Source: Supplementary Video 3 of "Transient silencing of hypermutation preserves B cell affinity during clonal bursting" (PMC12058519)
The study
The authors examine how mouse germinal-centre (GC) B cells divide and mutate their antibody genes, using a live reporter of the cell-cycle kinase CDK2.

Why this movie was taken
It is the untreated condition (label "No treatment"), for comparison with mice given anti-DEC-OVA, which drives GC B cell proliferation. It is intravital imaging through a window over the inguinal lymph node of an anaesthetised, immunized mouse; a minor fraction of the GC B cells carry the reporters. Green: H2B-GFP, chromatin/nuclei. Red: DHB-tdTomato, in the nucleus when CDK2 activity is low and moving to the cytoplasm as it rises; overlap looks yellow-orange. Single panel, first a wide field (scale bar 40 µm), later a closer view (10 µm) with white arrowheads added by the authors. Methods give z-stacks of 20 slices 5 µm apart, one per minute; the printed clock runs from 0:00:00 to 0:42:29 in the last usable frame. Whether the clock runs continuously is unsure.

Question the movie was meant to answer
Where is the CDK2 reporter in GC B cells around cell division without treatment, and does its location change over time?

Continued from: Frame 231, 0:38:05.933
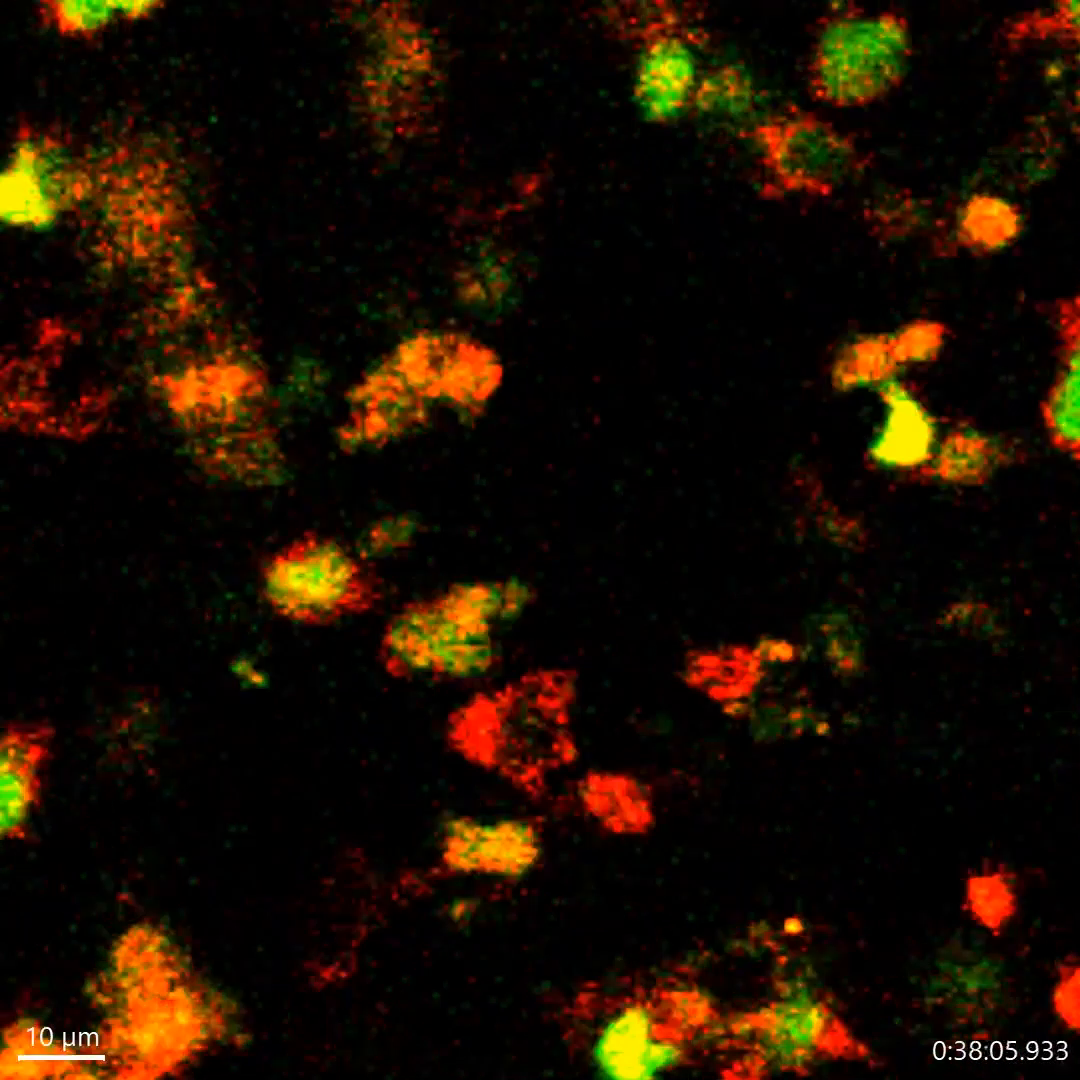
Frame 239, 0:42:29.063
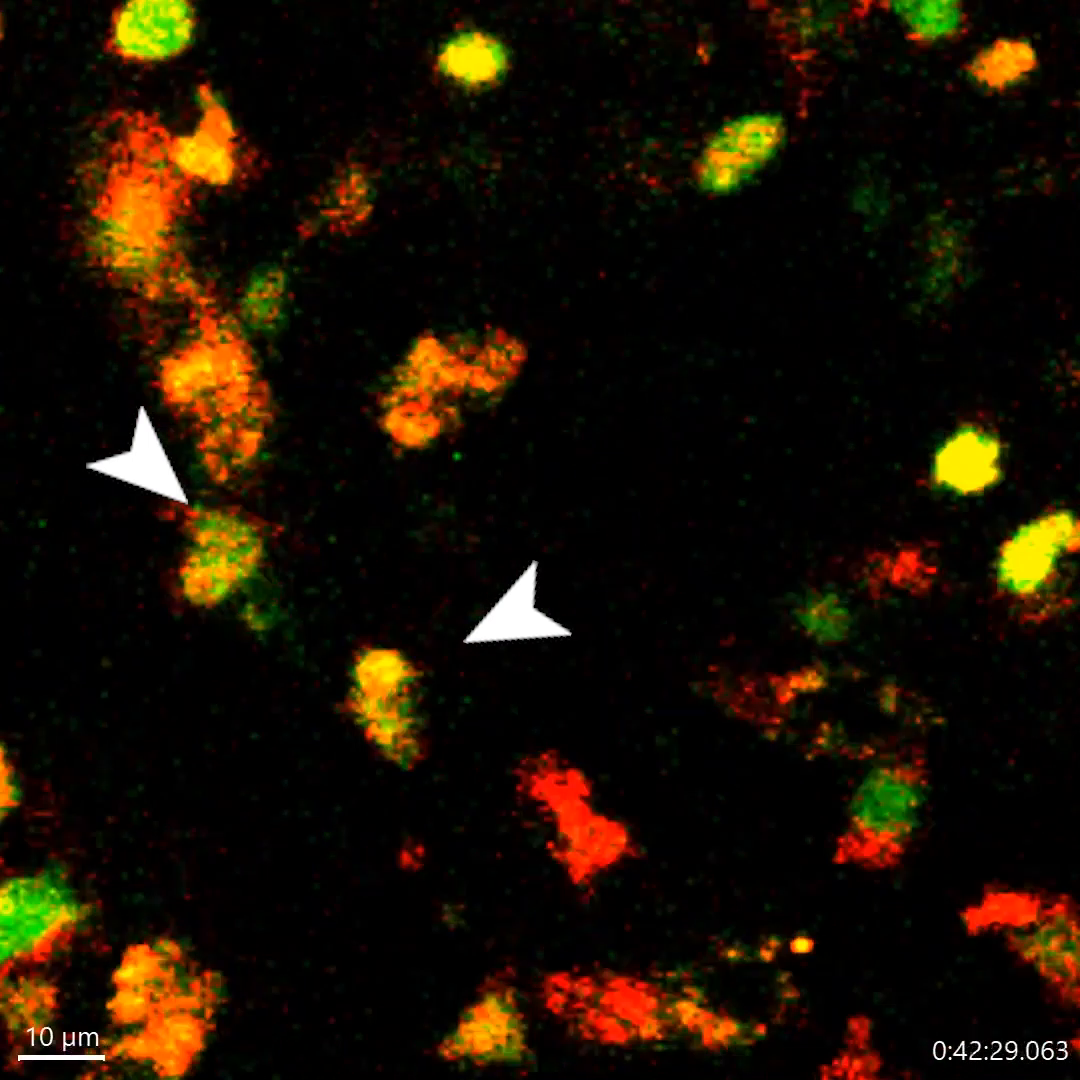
The two daughter GC B cells have probably settled into early G1 and begun crawling independently. About 22 minutes after anaphase, the arrowed left daughter mixes DHB through its H2B nucleus with little rim left; the crescent seen on one side at 39:11 is gone. Its sister also holds both markers together, though a bright mixed lobe joined it around 40:17 and may be an overlapping cell. Neither has regained a clear rim, as expected if CDK2 activity fell after mitosis and stayed low to intermediate. A few minutes in one optical section cannot show whether they will rest or re-enter the cycle.

Each daughter shifts roughly 10 µm while the granular macrophage-like bodies stay put, and the gap widens from 16 to about 25 µm, so abscission is very likely complete. To the lower right, another cell keeps its H2B nucleus apart from DHB, showing that export remains resolvable and that neighbours are still at different stages.

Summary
Germinal-centre B cells cycle individually: CDK2 phosphorylation drives DHB out of H2B-marked nuclei, and low activity lets it return. In the wide field (to about 1:45), the cluster stayed unsynchronised. Low-CDK2 cells mixed with DHB-rimmed, probably S/G2 cells. One division was very likely, an H2B ring at 0:56–0:58 giving two bodies by 1:03, and a second marked cell probably divided at about 1:33–1:35, although anaphase was not resolved in either.

In the closer view, whose clock restarted, one rounded cell kept a clear DHB rim until 6:34. From 7:29 DHB mixed through its H2B area, probably after nuclear-envelope breakdown rather than because CDK2 fell. A plate-like H2B band appeared at 13:53 and again at 17:23–18:36, separating crescents at 20:26, and two daughters joined by a waist at 22:15. Their H2B bars stayed compact to about 28 min. DHB was in one nucleus by 29:19 and entered the other at 30–31 min as its bar widened; it was in both at 42:29, as expected if CDK2 activity fell in early G1. Neighbours meanwhile crawled, mostly without changing reporter state.

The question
Partly answered. Without treatment, DHB location does change around division. It lies outside the nucleus beforehand (2:00–6:34), mixes through the chromatin region in mitosis (7:29–20:26), and is not concentrated over the compact chromatin just after separation (23:28 to about 28 min). It then returns to the daughter nuclei, about 9–11 minutes after anaphase, and is still there at 22 minutes, apart from a brief rim around one of them at 36–37 min. In the daughter followed throughout, displayed nuclear DHB relative to surrounding cytoplasm goes from about 0.7 in the parent to about 1 in telophase and about 2 at the end. Those last frames favour low-to-intermediate CDK2 in both daughters, with no lasting renewed export.

Only this division was followed clearly. Single optical views, overlapping cells and display saturation make these ratios relative and prevent a firm CDK2 value. The movie ends too early to show whether the daughters rest or re-enter the cycle, and the treated condition is not shown here.

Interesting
1. About 13 minutes passed between DHB mixing and H2B separation, with a plate-like band visible for at least the last five to seven. Much of mitosis may therefore be spent waiting at metaphase, perhaps on the spindle checkpoint. Confidence is moderate, because the start is inferred and images come about once a minute. A nuclear-envelope marker with tubulin imaging, across many divisions, would test it.

2. The dividing cell hardly moved relative to the drifting tissue, and its daughters began crawling apart only late, around 39–42 min. Cortical rounding and cytoskeletal rebuilding may suspend migration and keep sisters sharing one niche briefly. I am fairly confident of the pause in this pair, but not of its generality or cause. Three-dimensional tracking, with actin and myosin reporters, would test both.

3. Crawling cells, many of them low-CDK2, repeatedly became bars, hooks or dumbbells and then compact again within minutes. Their nuclei are probably squeezed between neighbours, which can mimic division. Confidence is moderately high, though overlap explains some cases. Membrane and lamin labels, faster volumetric imaging, and myosin inhibition would test this and check for nuclear damage.

